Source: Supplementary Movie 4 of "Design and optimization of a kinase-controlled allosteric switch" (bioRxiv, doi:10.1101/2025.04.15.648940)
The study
The authors build protein domains meant to change shape when a chosen kinase phosphorylates them, insert them into target proteins, and test in cultured cells whether the kinase then controls the target. One target is a nanobody against F-actin, carrying an ERK-directed switch (version 3) and fused to TagRFP.

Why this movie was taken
It is one of four matched movies (phosphorylatable PRTP or mutant PRAP switch, without or with MEK inhibition). Here HEK293T cells carry the PRAP version, whose target threonine is replaced by alanine, and are treated with a MEK inhibitor (U0126, 10 µM, at least 30 min beforehand) to block ERK activation. Cells were serum-starved overnight; serum was added about 2.5 min into imaging ("+ serum" label). Left: nanobody-TagRFP, showing where the nanobody is. Right: ErkKTR-iRFP, a reporter that leaves the nucleus when ERK is active. Both are greyscale, same field, spinning-disk confocal, 60x oil objective, one frame per 30 s, clock 00:00 to 24:30 min. Scale bar length is not stated for the movie.

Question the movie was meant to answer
Does the distribution of the mutant nanobody or of the ERK reporter change after serum in MEK-inhibited cells, and if so when and where?

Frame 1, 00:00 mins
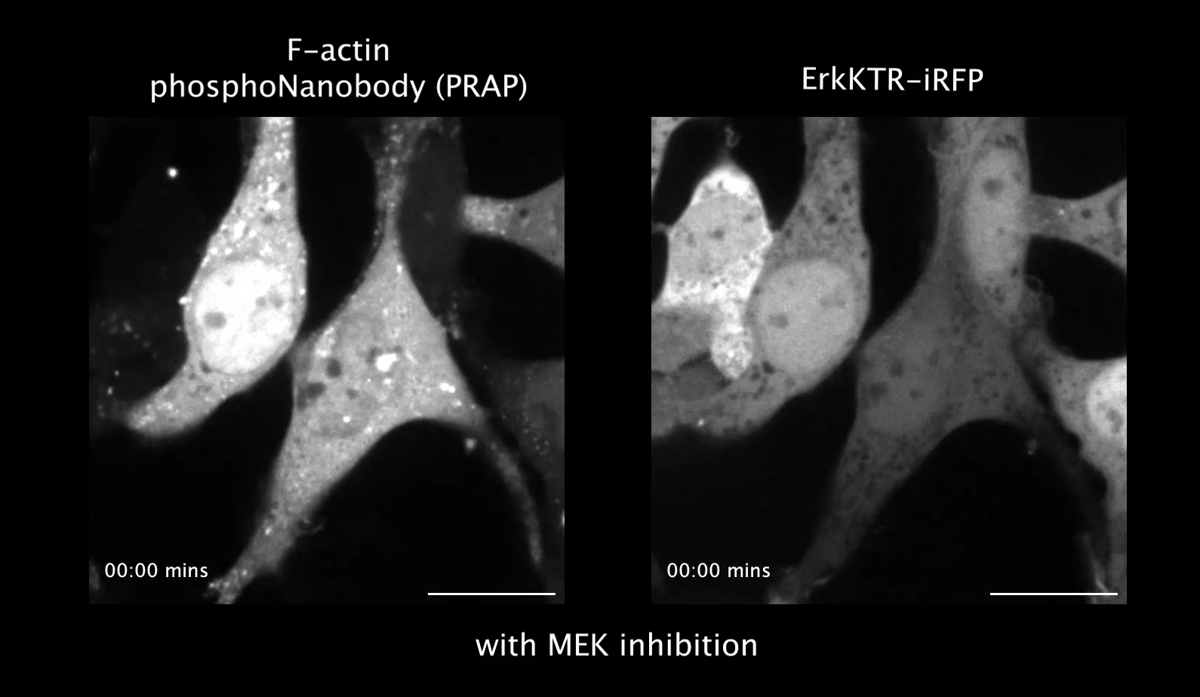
These HEK293T cells carry two probes linked to one pathway. Serum growth factors normally act through Ras, Raf and MEK to activate ERK. ERK phosphorylates the KTR, which weakens its nuclear import and favours export, so the nucleus-to-cytoplasm ratio reports kinase activity within minutes. The actin nanobody carries an ERK-directed switch, but in PRAP alanine replaces the target threonine, so ERK cannot phosphorylate that site. With U0126 also blocking MEK, serum is about to test whether anything other than this phosphorylation moves either probe.

Before serum, ERK activity appears low in most cells but not uniformly so. KTR is concentrated in the nuclei of the cell with the large round nucleus (about 1.5 times its cytoplasm) and of neighbours to its right, but only weakly so in the dim central cell (about 1.2 times). One strongly expressing cell, with little nanobody, holds more KTR in its cytoplasm than its nucleus, perhaps from residual kinase activity or reporter overload.

The nanobody looks largely unbound to actin: it fills the cytoplasm diffusely, with no clear cortical rim or filaments, and is enriched in the round nucleus but not in the central cell's. Its bright cytoplasmic puncta are probably aggregates or vesicles, which a single frame cannot distinguish.

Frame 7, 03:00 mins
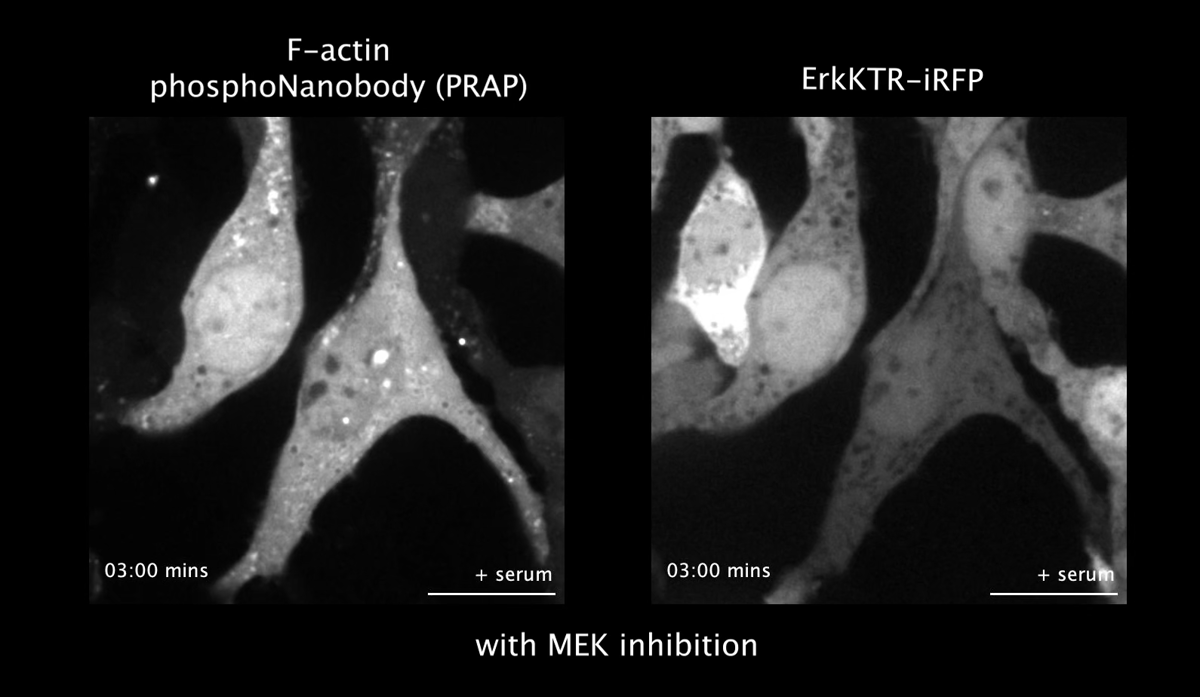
The KTR gives no sign of ERK activation about 30 s after serum. If anything its nuclear contrast rises, from about 1.5 to 1.7 times the cytoplasm in the round nucleus and from 1.2 to 1.3 in the central cell's, the opposite of export. This fits the MEK block, but KTR export usually takes several minutes, so it is too early to call.

The nanobody signal in the whole round-nucleus cell has faded steadily since the first frames, before serum. The nucleus dims somewhat faster than the cytoplasm but is still about 1.3 to 1.4 times brighter. Serum cannot have started this, nor can phosphorylation of the missing threonine. Because both compartments fade together, bleaching is likelier than net nuclear export, though focus drift could contribute.

Between 02:30 and 03:00 several cells change together. The strongly expressing cell narrows and its lower cytoplasm brightens, a gap opens beside the central cell, and that cell's right-hand process fills in. Serum lipids such as LPA can trigger Rho-driven contraction without ERK; a focal shift during addition may add to it, since nucleoli and puncta also fade. The nanobody still marks no cortical rim or filaments.

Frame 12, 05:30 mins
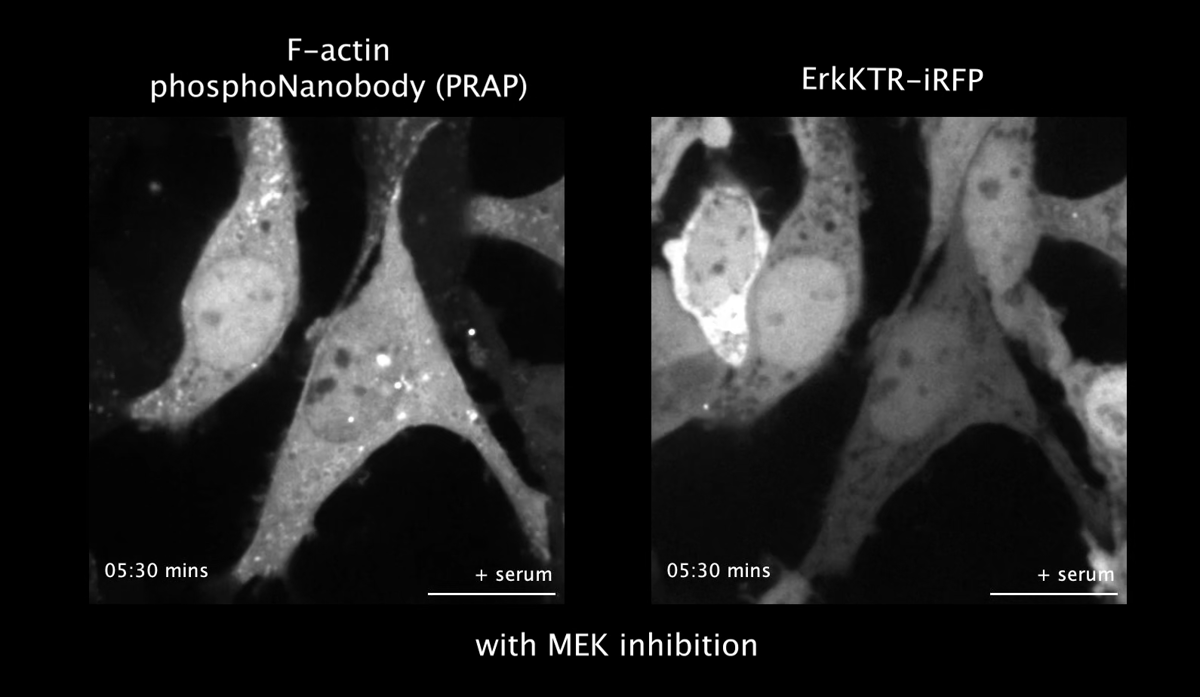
Three minutes after serum, ERK still appears blocked: the KTR remains concentrated in the round nucleus and has not moved into its cytoplasm. In the central cell, nuclear contrast has climbed to about 1.45 times the cytoplasm from 1.2 before serum, the opposite of what activation would produce. The nanobody's nuclear contrast there hardly changes, so this may be partly real KTR accumulation, though altered cell height or focus remains possible.

Several cells contract and bleb. In the strongly expressing cell, rounded bulges grow from the lower end between 03:30 and 04:00, shrink by 05:00, and a new one appears on its left flank at 05:30. Small blebs also appear on the round-nucleus cell's outer edge, a rounded bulge swells from the neighbour above by 05:30, and the right-hand neighbour's lower cytoplasm crumples into a lumpy strand. Such cycles usually mean that myosin pressure pushes membrane off the cortex, then new cortical actin pulls it back. Real contraction, probably Rho-driven and ERK-independent, is therefore likely. The KTR filling the blebs is displaced cytoplasm, not export.

The nanobody keeps fading in the round-nucleus cell, more slowly and in nucleus and cytoplasm alike, which favours bleaching over export. The central cell forms a small protrusion on its upper left shoulder and a faint bright line along its left edge, possibly cortical binding or just a fold, but most nanobody stays diffuse.

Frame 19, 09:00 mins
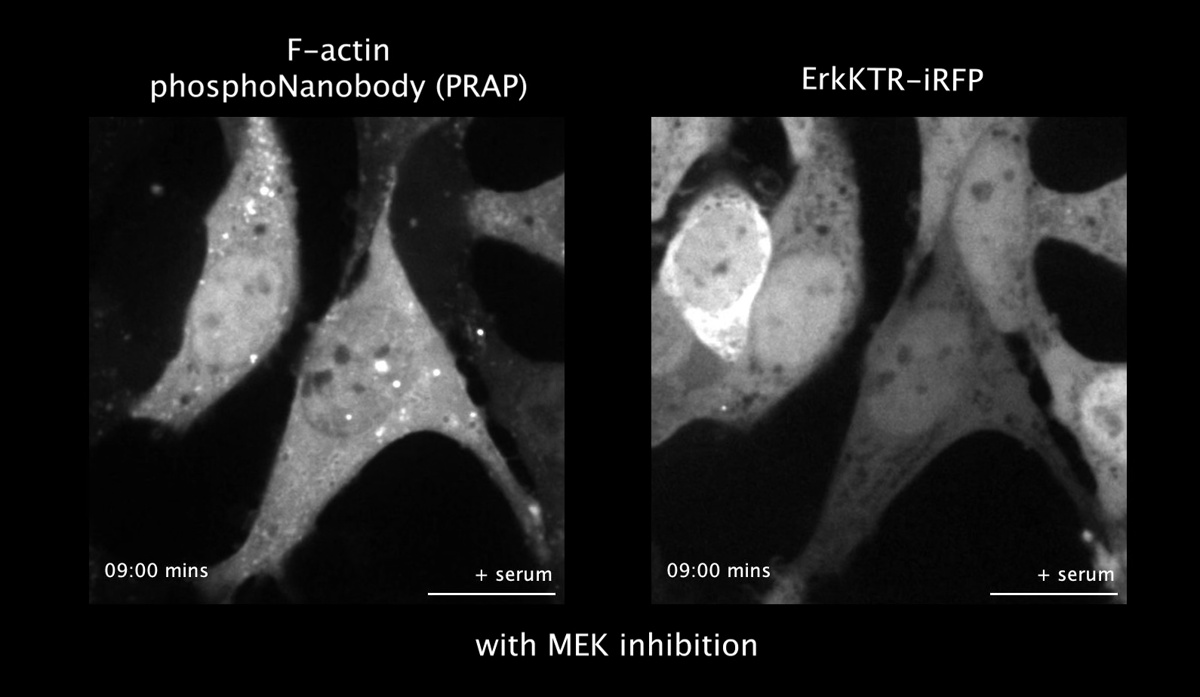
About six and a half minutes after serum, ERK shows no clear activation. The KTR still favours the round nucleus and the central cell's nucleus. The round nucleus contrasts a little less with its cytoplasm, but its edge is also blurrier, so a change in focal plane or nuclear height is a likelier cause than export. The most export-like change is in the lower right-hand neighbour, where nuclear contrast weakens from about 1.7 to 1.4 or 1.5. Its nucleus dims by only about 4% while the cytoplasm beside it brightens, so a change of shape could explain this, and the nucleus stays the brighter compartment. Without inhibitor, KTR export is usually evident by about now, so the MEK block looks increasingly convincing.

The contractile episode is subsiding. The strongly expressing cell reabsorbs its left-flank bleb by 06:30 and becomes smoother and rounder, probably as cortical actin re-forms and myosin tension eases. Thin curled ruffles flicker along its upper margin and left flank. The central cell loses its shoulder protrusion and small lower-edge spikes, while its right-hand process thins. The neighbour to its right broadens, so these cells are still remodelling despite MEK inhibition.

The nanobody remains mostly diffuse, without filaments or a cortical rim. The central cell's bright left edge has faded, so it was a transient fold or protrusion rather than stable cortical binding.

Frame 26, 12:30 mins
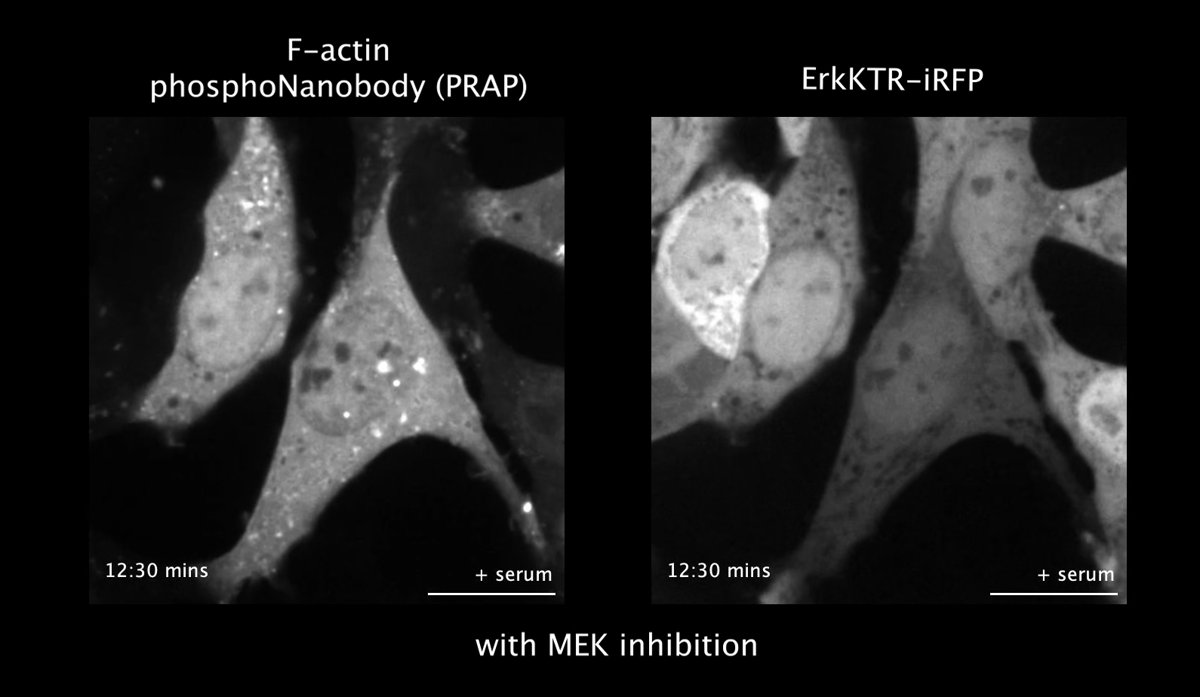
Ten minutes after serum, ERK still shows no activation. The KTR remains concentrated in the round nucleus, whose edge is now sharper, and enriched in the central cell's nucleus. That recovery of the edge supports focus or nuclear height, not export, as the cause of the blur at 09:00. Serum-driven KTR export would normally be clear by now, so the MEK block appears to be holding.

The strongly expressing cell has moved from blebbing to spreading. It becomes broader and more angular, its lower cytoplasm dims and turns mottled, and it presses against the round-nucleus cell. The dimming probably reflects cytoplasm thinning and redistributing, rather than KTR import. The gap beside the central cell's apex closes by about 11:00, and a crescent of cytoplasm appears along the round nucleus's outer flank, perhaps a fold or a shift in nuclear position. Cell shape thus keeps changing without detectable ERK activity.

The nanobody stays diffuse and punctate, without clear actin filaments or a sustained cortical rim. The round nucleus remains modestly enriched, about 1.15 times the cytoplasm above it, slightly less than at 05:30. Nucleus and cytoplasm continue to fade together, so a small net loss from the nucleus is possible but bleaching accounts for most of the change.

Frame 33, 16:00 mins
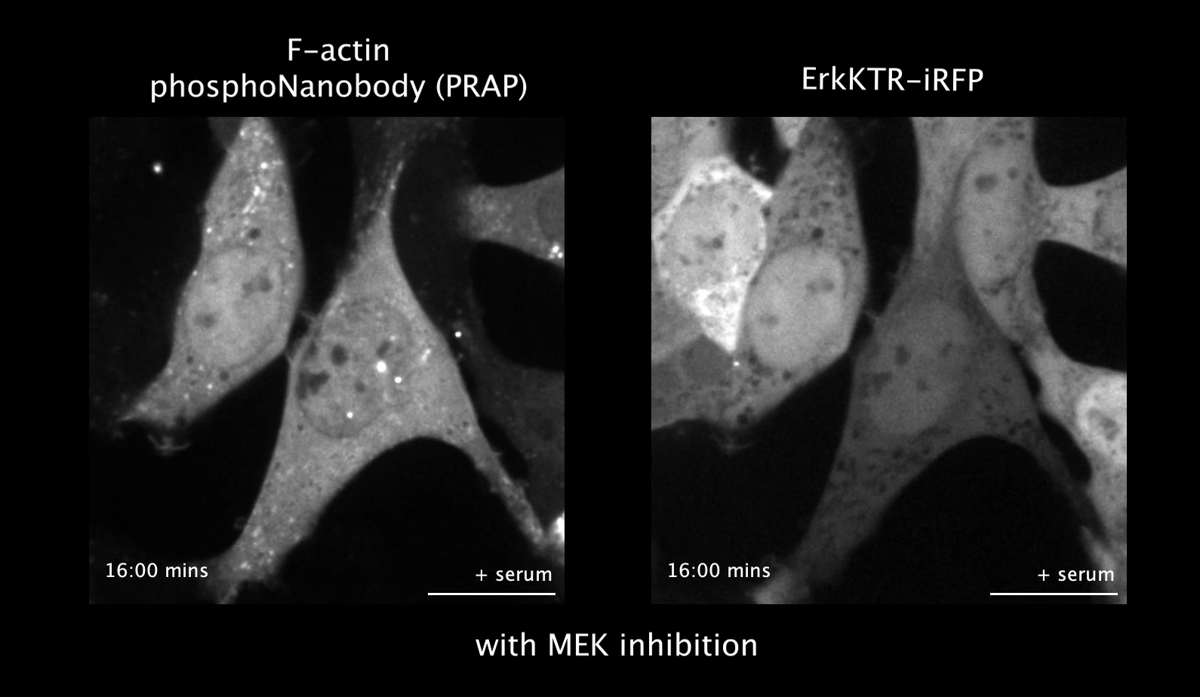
ERK still appears blocked about 13.5 minutes after serum: the KTR stays concentrated in the round nucleus and enriched in the central cell's nucleus, with no shift into cytoplasm. The strongly expressing cell keeps its cytoplasmic bias, as it had before serum.

The cells continue to spread and probe. From about 14:00 the strongly expressing cell loses its rounded top for angular corners, with fine projections above by 15:30, while its left cytoplasmic rim dims, probably by thinning. The round-nucleus cell extends its lower flank toward the central cell, and thin processes, probably filopodia or retraction fibres, reach into the gap. From about 14:30 the edge of another cell, rich in nanobody but with no matching rise in KTR, pushes in beside the tip of the central cell's right-hand process. This points to actin remodelling that does not require detectable ERK activity.

The nanobody shows the thin processes only faintly, as does the KTR, so cytosolic filling explains them without actin binding. Many of the central cell's puncta fade while vesicle-like voids sharpen in several cells, and both probes dim slightly together near 16:00, so a slightly different focal plane may contribute. The nanobody otherwise stays diffuse.

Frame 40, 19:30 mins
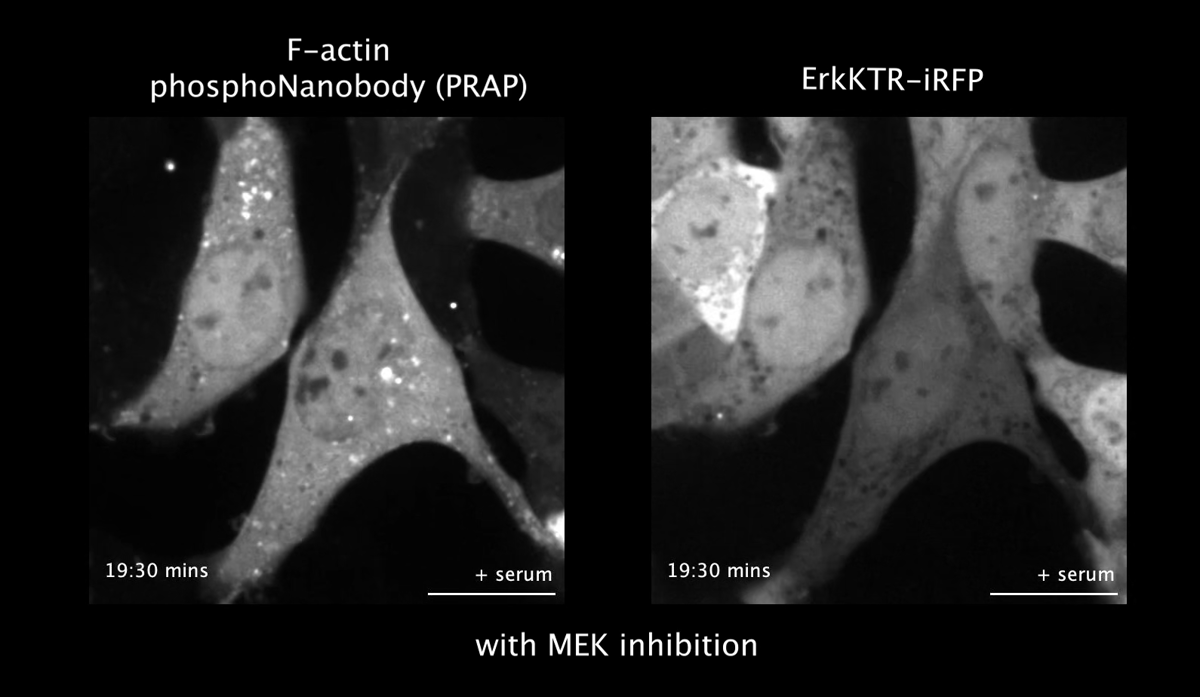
Seventeen minutes after serum, the MEK block still appears to hold: the KTR remains concentrated in the round nucleus. The central cell's nucleus stands out slightly less, but its outline also softens in the nanobody signal, so a focal or nuclear-height change is likelier than export.

The strongly expressing cell continues to reorganise. Its nucleus shifts up and to the left, while KTR-rich cytoplasm is confined more to its bright lower tip and upper right corner. This is displaced cytoplasm as cell and nucleus change shape, not evidence of ERK activation.

The nanobody's puncta are mobile. In the round-nucleus cell they move from a scattered arrangement into clusters above the nucleus, and from about 18:00 more appear to the right of the central cell's nucleus. The KTR shows no matching spots, so they are probably vesicles or lysosomes holding TagRFP, or mobile aggregates; focus may exaggerate their number. Their return suggests the fading at 16:00 was not a lasting loss. The remaining nanobody stays diffuse, without an actin rim or filaments.

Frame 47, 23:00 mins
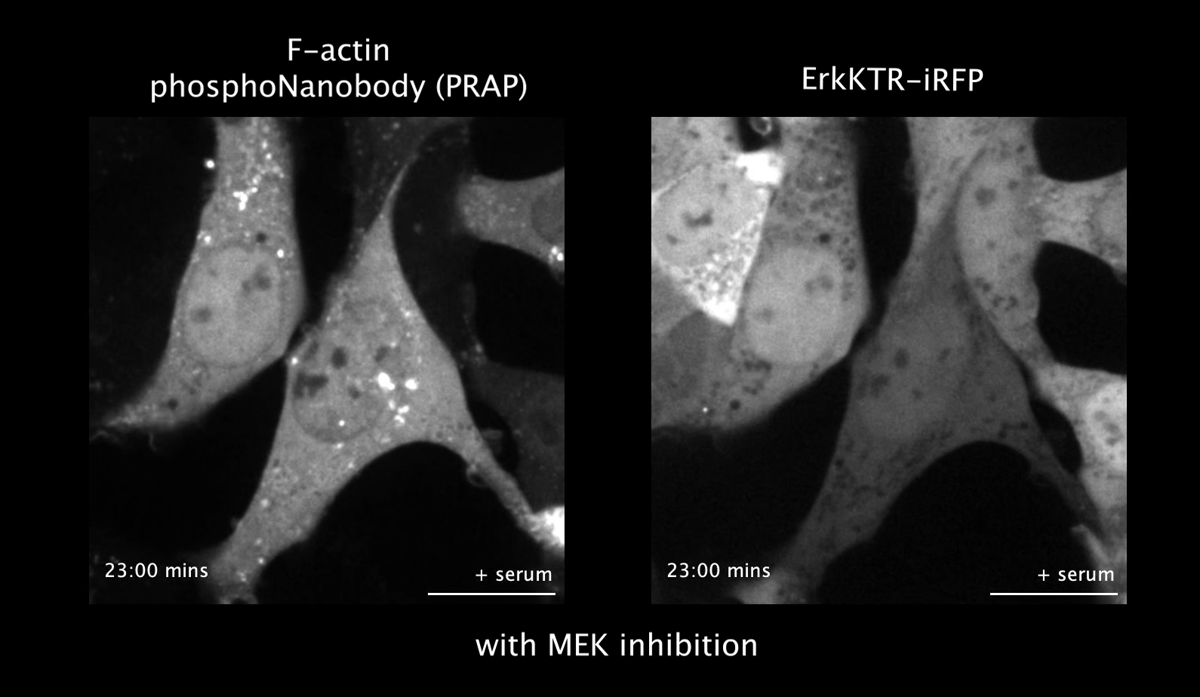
About 20 minutes after serum, ERK still appears blocked: the KTR remains about 1.5 times brighter in the round nucleus than in its cytoplasm. In the central cell nuclear contrast continues to slip, to about 1.3, although its outline is sharper again in the nanobody signal. That is back near the level before serum and its cytoplasm has not gained KTR, so it is a return to baseline rather than clear export.

The main activity is organelle movement and cell reshaping. The central cell's nanobody puncta gather into fewer, brighter clusters to the right of its nucleus, probably by microtubule transport and perhaps clustering or fusion of vesicles. One spot moves steadily along the top of the strongly expressing cell, which has little diffuse nanobody. KTR-excluding vesicles become more distinct above the round nucleus and collect in the right-hand neighbour's lower flank.

The strongly expressing cell packs KTR-rich cytoplasm into a brighter upper corner while its lower cytoplasm becomes more mottled, continuing the displacement seen earlier. From about 22:00, a small loop, perhaps a ruffle or bleb, appears above that corner. The nanobody-rich cell edge beside the tip of the central cell's right-hand process keeps advancing. The diffuse nanobody still outlines no cortex or filaments.

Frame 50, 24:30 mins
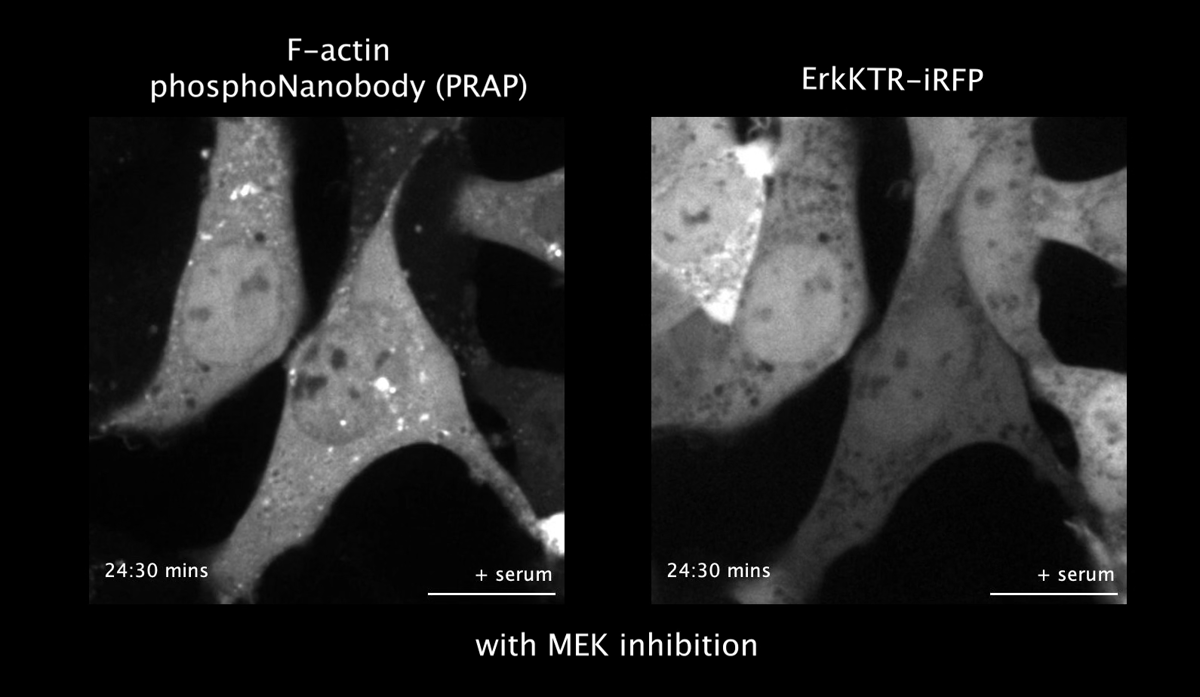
ERK still appears blocked as the movie ends, 22 minutes after serum: the KTR stays concentrated in the round nucleus and weakly enriched in the central cell's. The nanobody also remains diffuse, with no actin rim or filaments. Because the threonine is missing and MEK is inhibited, this movie alone cannot say which prevents a response. The untreated PRAP movie must show that serum drives KTR export.

Vesicle traffic continues without detectable ERK activity. KTR-excluding vesicles line up in rows above the round nucleus by 24:00 to 24:30, probably along microtubules or a cytoplasmic fold. The round-nucleus cell's nanobody puncta draw into a short bar, while the central cell's bright cluster loosens and its right-hand spots shrink or leave focus. That loosening weakens my suggestion of fusion and favours reversible clustering.

The strongly expressing cell's KTR-rich lower cytoplasm narrows beside its nucleus, continuing the earlier displacement, and its loop changes shape without retracting.

